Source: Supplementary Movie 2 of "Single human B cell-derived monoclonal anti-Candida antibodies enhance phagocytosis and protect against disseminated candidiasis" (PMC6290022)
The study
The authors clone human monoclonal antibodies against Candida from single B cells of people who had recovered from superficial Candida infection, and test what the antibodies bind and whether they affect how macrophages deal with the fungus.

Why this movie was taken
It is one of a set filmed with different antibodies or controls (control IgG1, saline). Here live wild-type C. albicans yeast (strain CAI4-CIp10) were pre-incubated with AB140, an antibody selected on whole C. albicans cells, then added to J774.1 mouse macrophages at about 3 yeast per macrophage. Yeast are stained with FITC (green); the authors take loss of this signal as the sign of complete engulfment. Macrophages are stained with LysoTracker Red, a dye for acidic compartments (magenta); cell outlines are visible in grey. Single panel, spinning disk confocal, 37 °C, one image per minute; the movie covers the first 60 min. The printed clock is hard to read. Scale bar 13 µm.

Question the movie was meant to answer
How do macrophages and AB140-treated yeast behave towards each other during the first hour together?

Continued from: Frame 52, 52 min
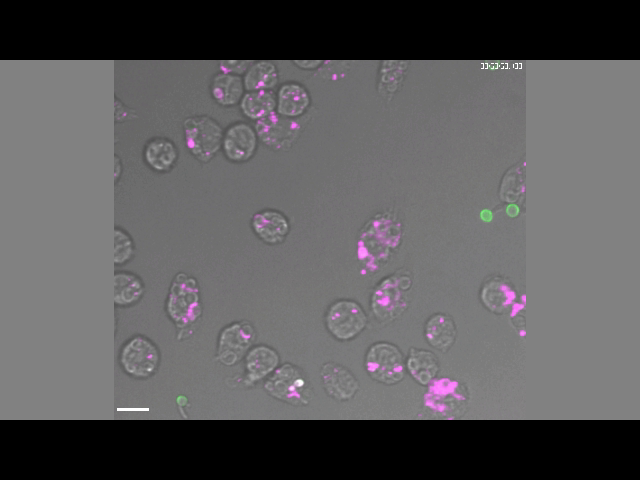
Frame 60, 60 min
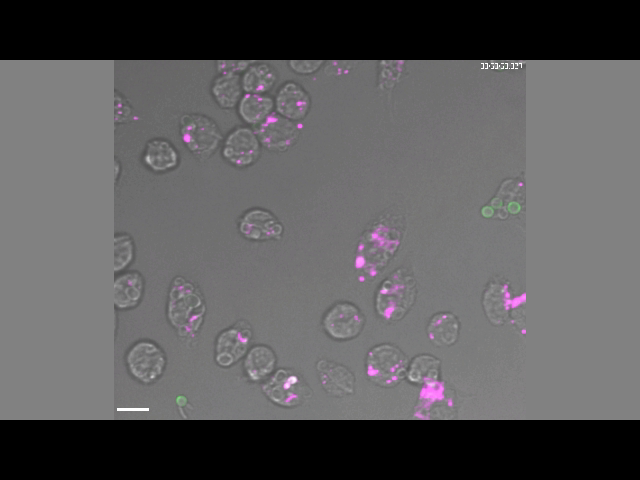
The newcomer macrophage moves from contact to capture of the germinating pair, without finishing the meal. By 54 min it spreads over this group and a third FITC-positive yeast appears at its margin, perhaps carried in or newly in focus. That yeast shifts about 2 µm to meet the outer one by 58-59 min, probably as actin retracts. In the last minute the outer and third yeast lose more than half their FITC while the inner one dims little and the untouched lower-edge yeast not at all. Bleaching cannot explain that; first acidification or a local focus change could, and one frame cannot decide.

The long-armed macrophage takes one more: a yeast appears at its margin at 54 min, flanked by LysoTracker, and its FITC drains away by 57-58 min.

A macrophage below the most acid-rich cell concentrates LysoTracker at one pole from 57 min, while the central macrophage shows clear round bodies with little LysoTracker, so acidification remains uneven. The lower-edge yeast's second outgrowth reaches about 3 µm.

The first hour therefore ends with most yeast in view internalised and germ tubes clear only on yeast that macrophages had not yet enclosed. The movie cannot show killing.

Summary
Macrophages extend protrusions, bind yeast, and either pull them in or move up to them. They then close membrane around the prey and acidify it. Receptor binding, actomyosin force and the Fc/lectin split are inferred, not seen. Uptake began within 2 min and dominated to about 24 min. Single yeast often lost FITC within a few minutes of contact, while clumps were held longer: a macrophage at the upper field edge pulled in a clump at almost 3 µm/min from about 2 min, and at least six yeast dimmed together by 7 min and were dark by 12; the acid-rich macrophage gripped four from 3 min, dark by 8, then a trio reached at 12 min, dark by 17-18. LysoTracker gathered around some meals, most clearly on one body in the upper cluster from 25-29 min, where it fluctuated, fading near 43-49 min and returning by 50-57 min. Free yeast bore nubs by 15-16 min and germ tubes of 3-4 µm by 32 min. Even germinated yeast were taken, one drawn about 11 µm and dark by 39 min. At 60 min a newcomer held germinating yeast, two of them dimming, and the out-of-reach lower-edge yeast bore two outgrowths.

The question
Macrophages reached for, captured and, in most cases, internalised AB140-treated yeast, often feeding repeatedly; yeast that stayed outside germinated. As description, the movie answers this clearly: capture at 0-5 min, reeling-in and body movement at 1-16 min, clump uptake at 6-9 and 16-18 min, germination from 15 min, and uptake of germinated yeast at 35-43 min. The fate of the meals is answered only partly. FITC loss can reflect acid quenching or focus, though the free yeast, nearly constant to about 40 min, rule out bleaching for the abrupt losses. Digestion and killing were not measured; in earlier work with J774.1 cells and live C. albicans only 6% of phagosomes were LysoTracker-positive at 30 min and 9-19% acquired active cathepsin (PMC4324242). In the paper's control IgG1 and saline movies, about twenty or more yeast remain outside near 58 min, many with long germ tubes, against a handful here. That fits faster clearance with AB140, but these are single fields with different cell densities and yeast supply, and yeast are also engulfed in both controls, so the cause is not established.

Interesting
First, two clumps were held for about five minutes, then lost FITC almost together, and the largest clump also dimmed together after several minutes of pulling, though it faded over several more. Such yeast may share one large phagosome, with cup closure limited by membrane supply. I am moderately confident of the delay, less of the shared phagosome. Test with a membrane reporter, an actin probe and z-stacks.

Second, clear germ tubes were seen only on yeast not yet enclosed, and the tube of the yeast taken at 39 min could not be followed inside. Acid or nutrient limitation might delay growth inside, but earlier work found wild-type hyphae growing as well inside J774.1 cells as outside over 80 min (PMC4324242), so unstained tubes hidden in macrophages, or uptake before germination began, are at least as likely. My confidence in inhibition is low. Test with a hyphal reporter such as HWP1-GFP, longer imaging and blocked phagosome acidification.

Third, the stalled clump was filled with FITC rather than ringed, resisted uptake, and switched to FITC-LysoTracker overlap at 32-36 min. The control IgG1 movie contains a similar overbright doublet that a macrophage takes in and that becomes dual-positive by 16 min, so this is not peculiar to AB140. Dead or leaky yeast are the likeliest explanation: LysoTracker penetrates killed C. albicans in phagosomes (PMC4324242). My confidence is moderate. Test with a viability dye, an outside-only counterstain and a pH-insensitive yeast label.

